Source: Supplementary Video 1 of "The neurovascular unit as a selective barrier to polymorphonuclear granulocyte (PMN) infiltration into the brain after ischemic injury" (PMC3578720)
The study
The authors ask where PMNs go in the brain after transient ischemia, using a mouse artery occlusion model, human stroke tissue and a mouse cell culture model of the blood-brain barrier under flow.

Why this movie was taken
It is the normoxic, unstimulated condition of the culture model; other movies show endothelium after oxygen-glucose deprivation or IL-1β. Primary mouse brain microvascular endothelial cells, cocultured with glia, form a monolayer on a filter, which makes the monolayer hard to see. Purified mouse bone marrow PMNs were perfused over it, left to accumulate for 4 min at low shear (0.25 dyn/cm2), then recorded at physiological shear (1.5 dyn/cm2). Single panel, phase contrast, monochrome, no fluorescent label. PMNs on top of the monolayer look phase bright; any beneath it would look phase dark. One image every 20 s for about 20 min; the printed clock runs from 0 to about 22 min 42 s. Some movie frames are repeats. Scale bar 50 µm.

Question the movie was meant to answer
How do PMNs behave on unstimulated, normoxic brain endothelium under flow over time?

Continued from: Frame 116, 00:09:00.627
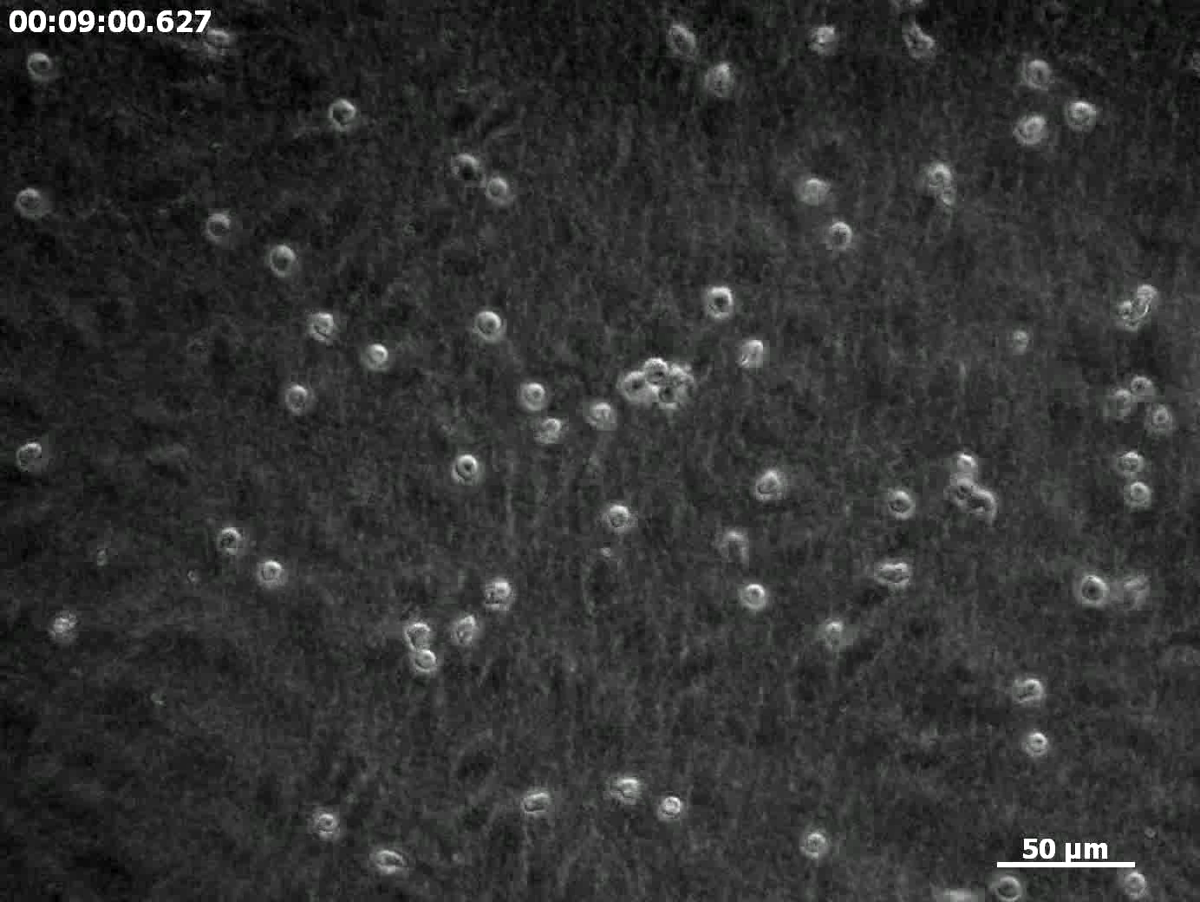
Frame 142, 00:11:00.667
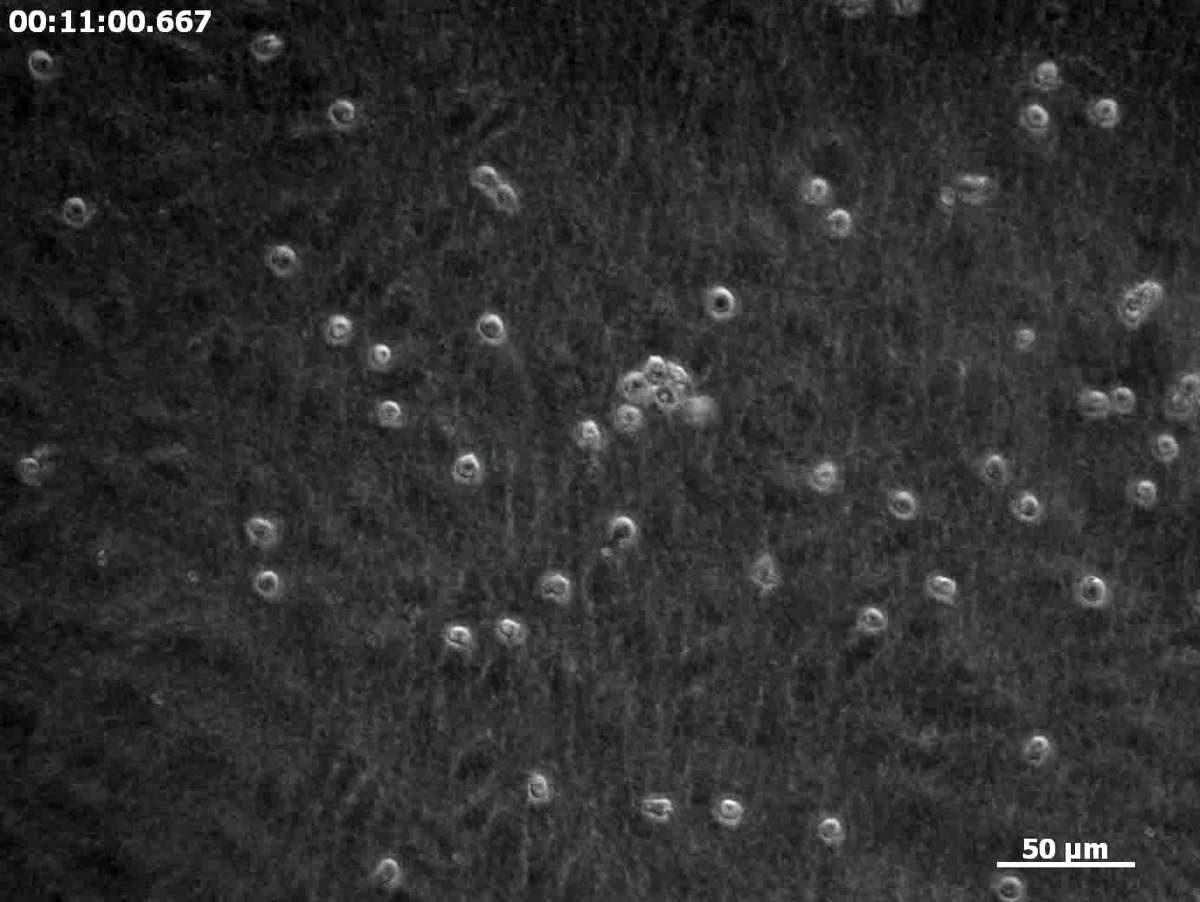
Neutrophils are now coming off faster than new ones attach: the field falls from nearly 70 cells to the mid-50s in two minutes, although some of these crawl out of view. On resting endothelium the integrin bonds probably turn over with too little ligand or chemokine to renew them. Roundness does not guarantee firm hold, as earlier notes suggested: a bright round cell just upstream of the clump creeps about 7 µm and is gone by 11:00. The blurred body now beside the clump is probably a freed cell in the flow. The cell beyond the clump's upper downstream side also disappears, by 10:20.

Remaining crawlers still cover about 15–20 µm. One upstream jumps nearly 20 µm in a single step, then slows, suggesting slip and recapture. Another joins the clump, while a downstream group breaks up.

The unresolved dark-centred cell has regained its bright rim. In a doublet below the clump, one member darkens at 9:40 while its partner stays bright. At 10:00 a single bright-rimmed cell lies where the dark one was and the bright partner's site is empty, so the darkened cell probably recovered on the luminal side and the partner detached.

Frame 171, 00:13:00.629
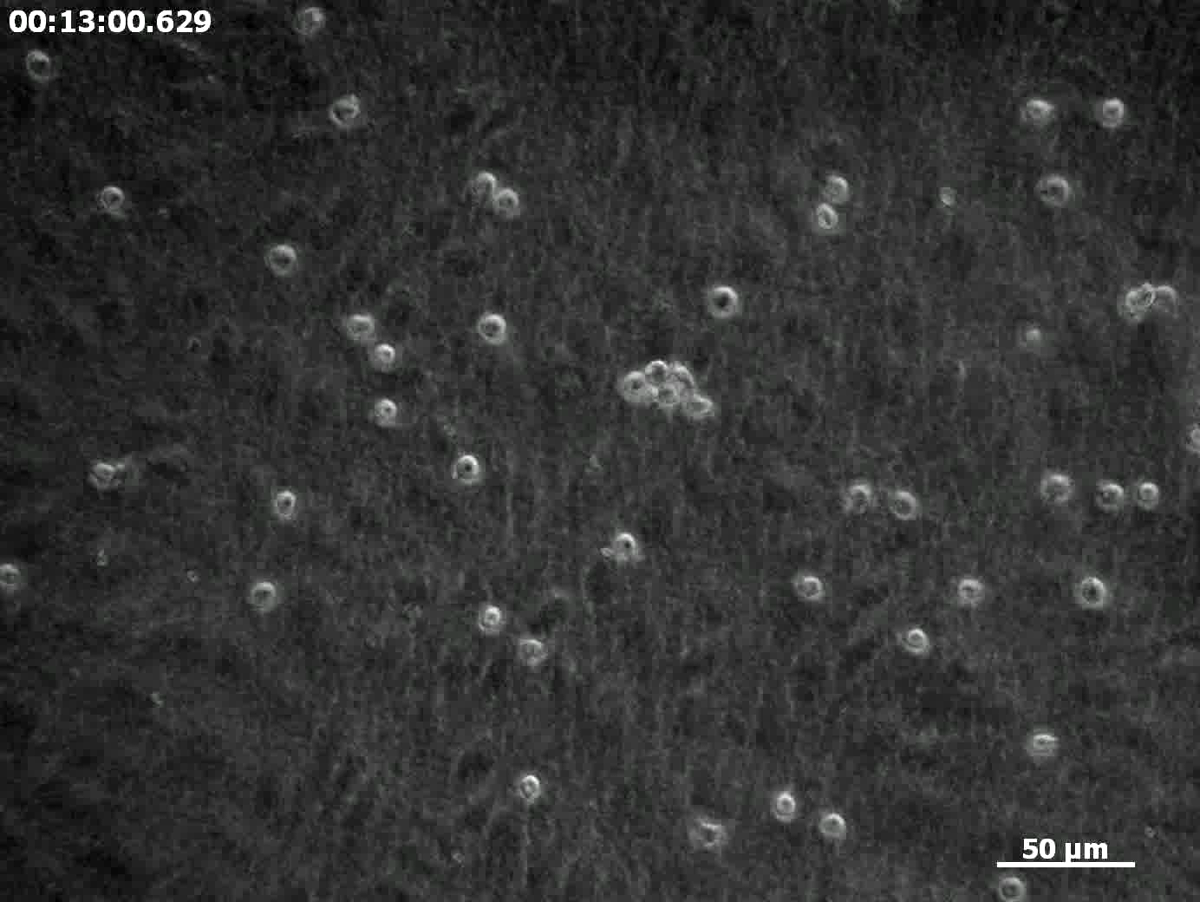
Besides detaching, one neutrophil now probably crosses the endothelium. Below the clump, a crawler keeps its normal size until 12:00, shrinks to a small bright body at 12:20, and at 12:40 is replaced within about 5 µm by a dark patch edged by a pale curved haze, still there at 13:00. In the companion IL-1β movie, cells the authors mark as crossing show the same sequence: the bright luminal part shrinks as the body passes beneath and turns phase dark. No other loss so far shrinks and leaves a dark body, so detachment fits less well here.

The field still falls from the mid-50s to the high 40s, mainly by lost grip. Losses include cells apparently set in place: two neighbours near the downstream edge are gone by 11:20, and a cell beside the central clump goes by 12:20. The blurred body beside the clump has also gone, consistent with a cell in the flow.

Those that remain still crawl. One travels around the clump's edge, about 25 µm in two minutes, using its neighbours as well as endothelium for contact. One downstream advances about 30 µm fairly steadily while rounding up. Others move in bursts of 15–20 µm in a single step, then almost stop, as slipping and re-engaged integrins would produce. Several evenly rimmed cells remain fixed.

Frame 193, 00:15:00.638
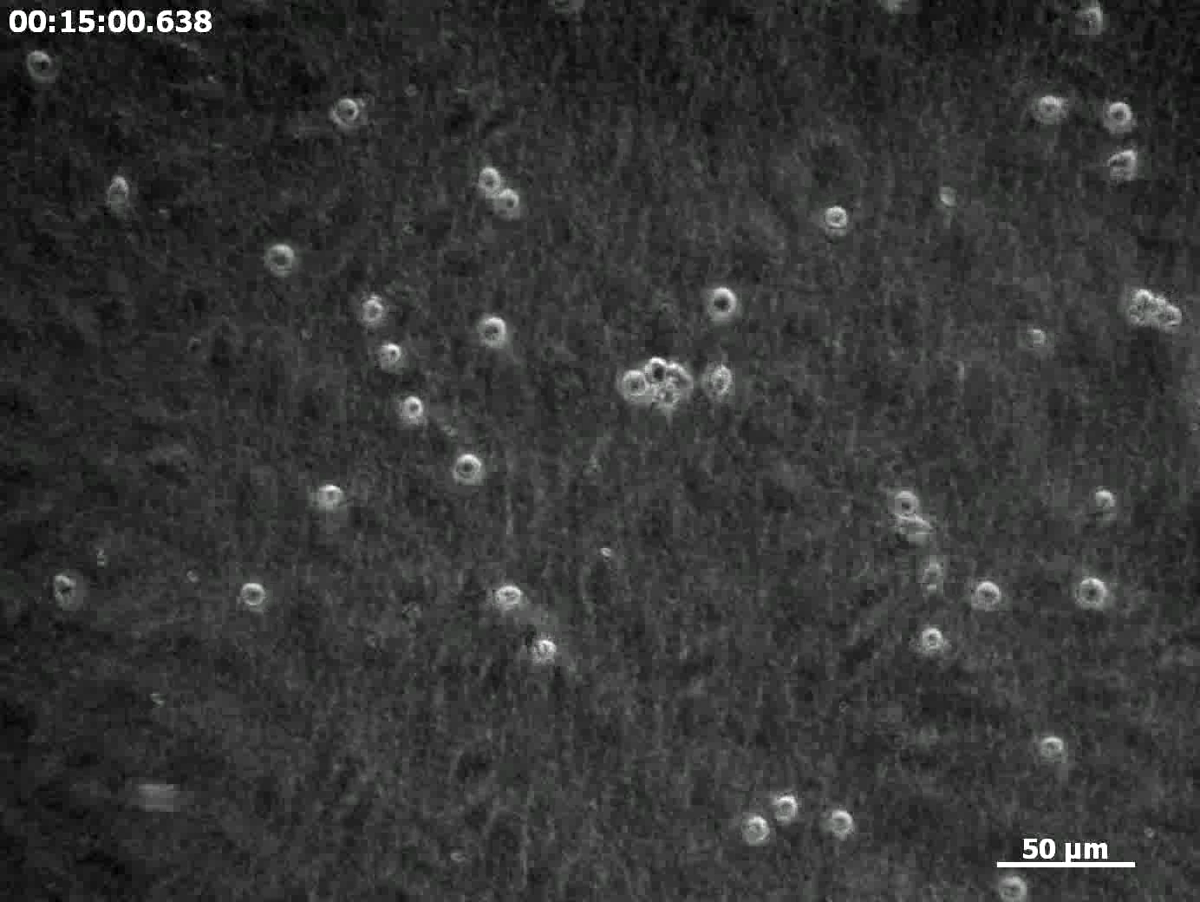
The neutrophils keep losing their hold: the field falls from the high 40s to about 40. A doublet member above and downstream of the clump and a cell near the lower edge are gone by 13:40, and the round cell just below the clump goes by 14:00. A streaked body at 15:00 is probably a freed cell; its stretch along the shared direction supports that being downstream.

Crawlers still steer. Downstream of the clump, one moves over 20 µm to a neighbour, flattens against it and works around its side. Another advances about 25 µm in even steps, drifting across the flow. By contrast, a cell creeps until 14:00, slips over 40 µm in two steps, then stops and looks flattened, as re-engaged integrins would allow. The cell at the clump's edge pulls free but stays beside it.

The dark patch left by the shrunken cell persists below the clump. Its dark spot shifts about 10 µm between 13:00 and 14:40, across the flow and slightly against it, until it lies beside the pair of bright cells there. That fits a neutrophil crawling beneath the endothelium, shielded from drag, although local endothelial change is not excluded. Both members of the pair keep bright rims, so they remain on the luminal side.

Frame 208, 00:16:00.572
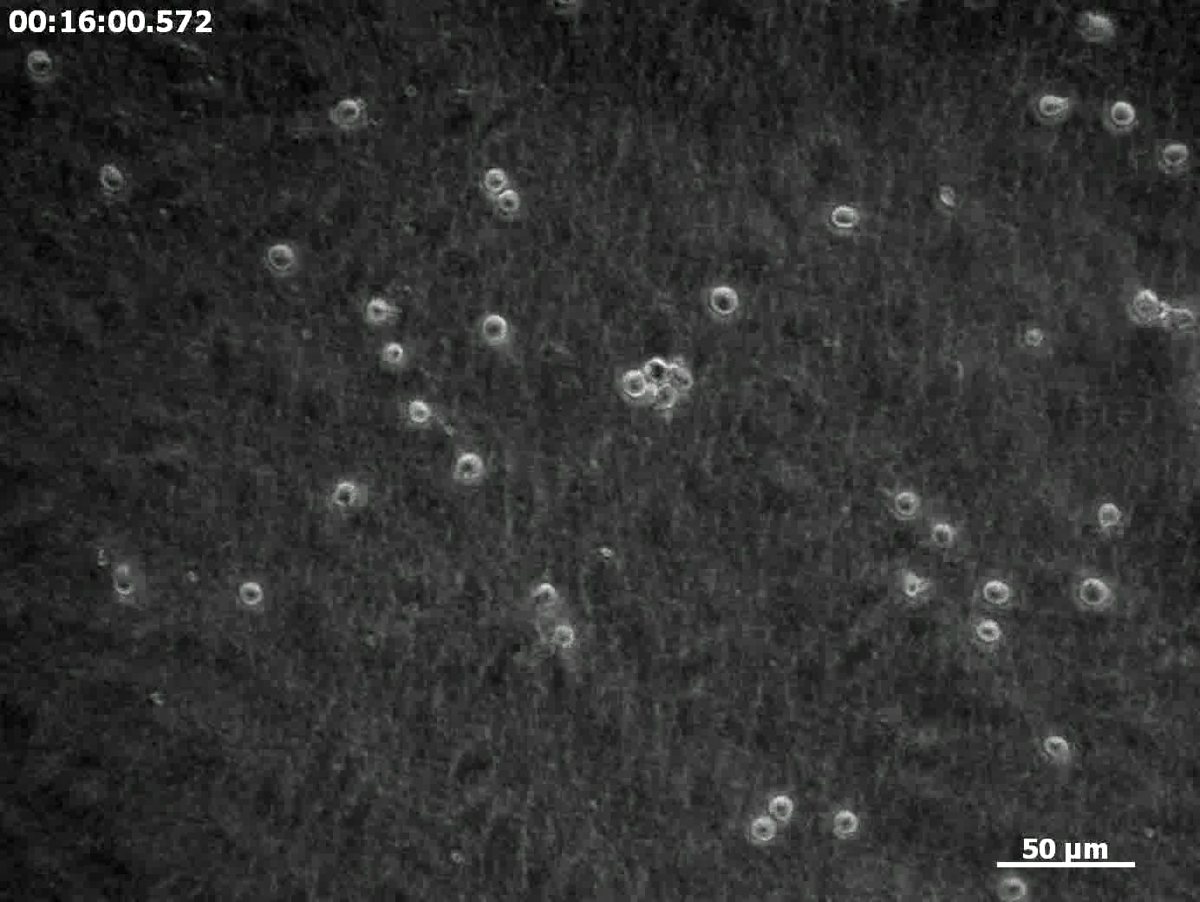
The neutrophils that remain mostly keep their grip: the field stays near 40 cells, with one clear loss. The neutrophil that had pulled free of the central clump stretches along the shared direction and slides about 8 µm by 15:20, then is gone by 15:40 with no dark cell left behind. Drag probably peeled it off as its last bonds gave way. Earlier losses may have removed the weakest binders, leaving a better-anchored population.

Mobile cells still alternate slip and hold. One near the upstream edge jumps about 20 µm in one step, then nearly stops; another jumps a similar distance and halts beside a stationary cell. Below the clump, the upper member of the pair holds until 15:40, then moves about 13 µm closer to its partner.

Active migration persists. Downstream, the cell flattened against its neighbour becomes compact and leaves, while one nearby creeps about 6 µm against the shared direction. The haze from the probable crossing still links the pair but blends into their haloes, so the cell beneath cannot be followed separately. No further neutrophil turns lastingly phase dark.

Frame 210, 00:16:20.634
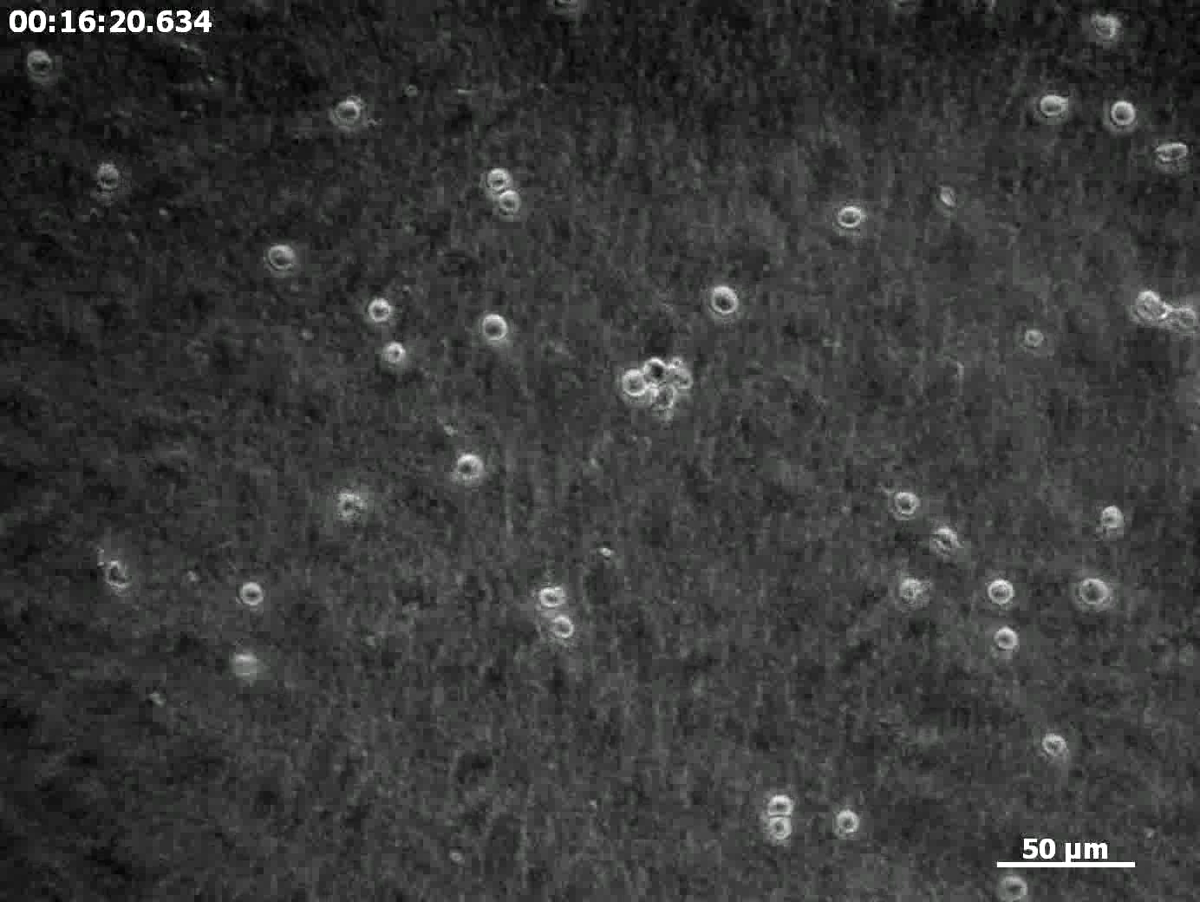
The neutrophils remain mostly anchored in these 20 s, and several remodel their contacts more than they travel. Below the central clump, the two members of the pair close from about 17 to 11 µm apart, and the haze between them merges into their bright haloes rather than clearly vanishing. The probable subendothelial neutrophil is therefore hidden by its luminal neighbours, and nothing shows that it has moved away. Upstream of the clump, one neutrophil pulls in a short downstream projection and rounds up almost in place, while another spreads with a ragged, dimmer outline and advances only about 4 µm. Actin protrusion and contraction are probably reshaping both while integrin bonds hold them.

One cell near the lower upstream edge shifts about 3 µm against the shared direction, and another downstream moves about 7 µm with it. Adhesion still fails: a compact round cell upstream of the clump vanishes without leaving a dark cell, so detachment is likeliest. A blurred body newly visible near the lower upstream edge may be drifting or just attaching. No new crossing is seen.

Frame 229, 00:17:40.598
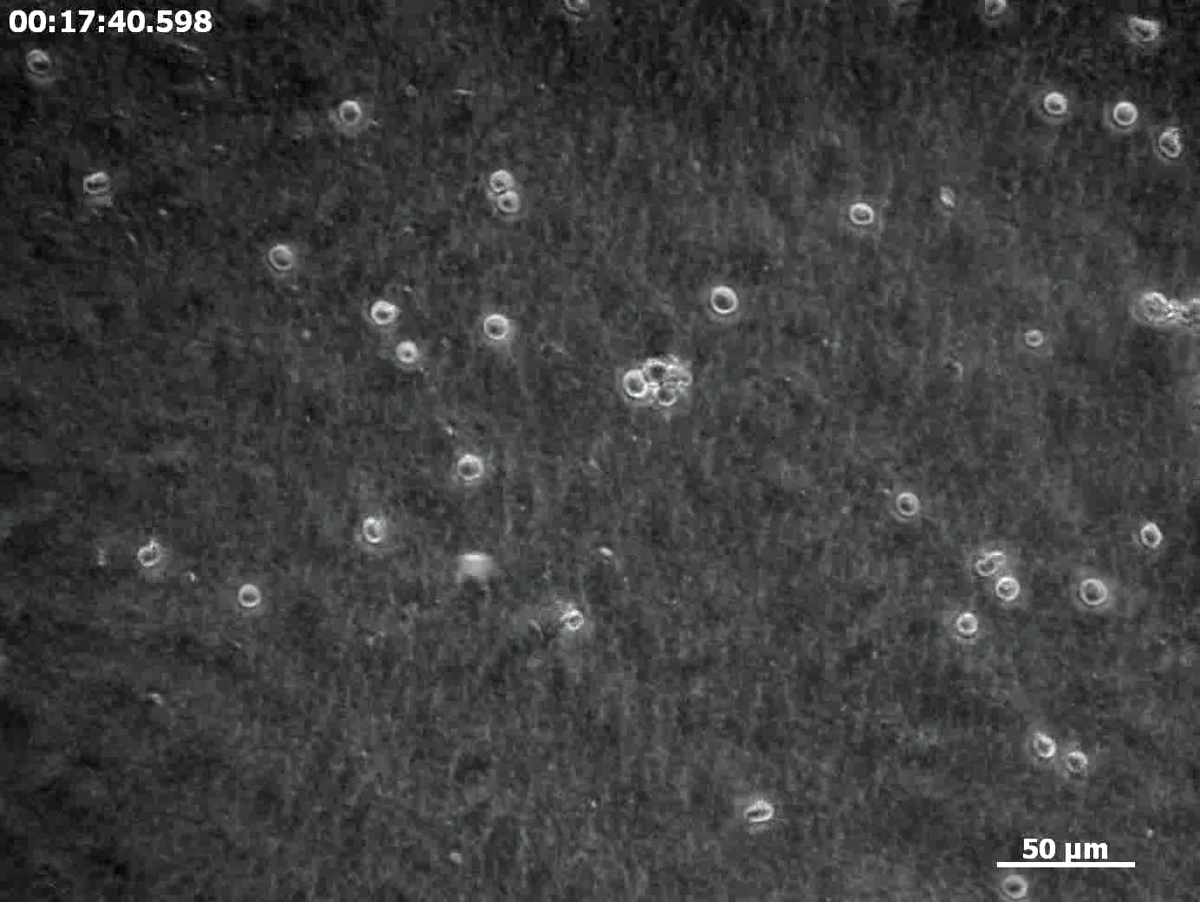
A second neutrophil probably crosses the endothelium. Below the clump, the pair's upper member is a full ring at 16:20, shrinks by more than half to a small bright ring at 16:40 without leaving its place, and is gone by 17:00. It does so within about 1–2 µm of where the 12:20 neutrophil shrank. By 17:40 haze and a dark streak spread beside the surviving partner. The shrinking matches cells marked as crossing in the IL-1β movie, but no separate dark body is clear at once, so this case is less certain. Two likely crossings at one site suggest a local exit point; in other inflamed endothelium neutrophils also share such hotspots (PMC10503216).

Other cells crawl against the flow. Near the lower edge, a doublet loses one member by 16:40; the survivor creeps about 7 µm against the shared direction and lengthens. A newly captured cell downstream also backs up about 5 µm. Actin protrusion with integrin turnover probably drives this, since drag cannot. Elsewhere a crawler advances about 18 µm to a fixed neighbour, and another apparently jumps over 20 µm in one step, then holds.

Weak attachments still fail, and the field falls below 40 cells. The earlier blurred body has gone, and a streaked one at 17:40 is probably a freed cell.

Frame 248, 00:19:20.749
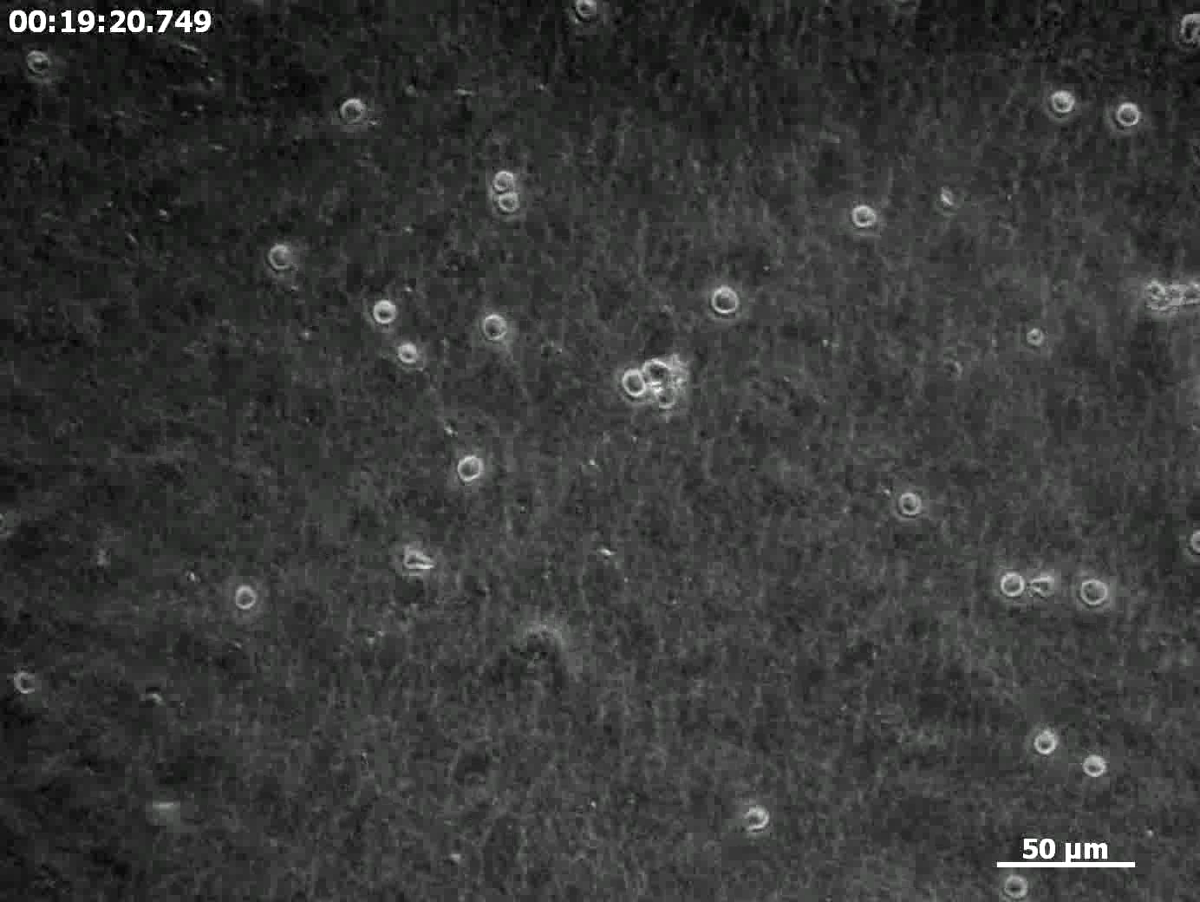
The neutrophils keep losing hold, and the field drops to the low 30s. A cell near the upstream edge barely moves until 19:00, then is gone by 19:20. Another crawls about 30 µm, stretching and narrowing until it lies beside a fixed cell, and is gone 20 s later, so both still and migrating cells can let go. Only one newcomer appears, near the lower upstream edge.

Below the clump, the pair's last member stays bright and near full size until 18:20 and is missing by 18:40. It lacks the clear shrinkage of its two former neighbours, so detachment and a crossing quicker than the imaging interval are both possible. With it gone, the haze stands out as an arc, reaching about 20 µm across by 19:20, with dark patches under its inner edge. This looks like the phase-dark bodies marked as crossed cells in the IL-1β movie, and it is wide for one luminal cell, so one or more flattened neutrophils probably lie beneath the endothelium there. Endothelial deformation remains an alternative.

Crawling persists: downstream, a neutrophil works about 20 µm around a fixed neighbour and ends as a tapered body on its far side, which fits polarised migration with a retracting rear. The evenly rimmed cells around the clump hold, probably the best-anchored remnant.

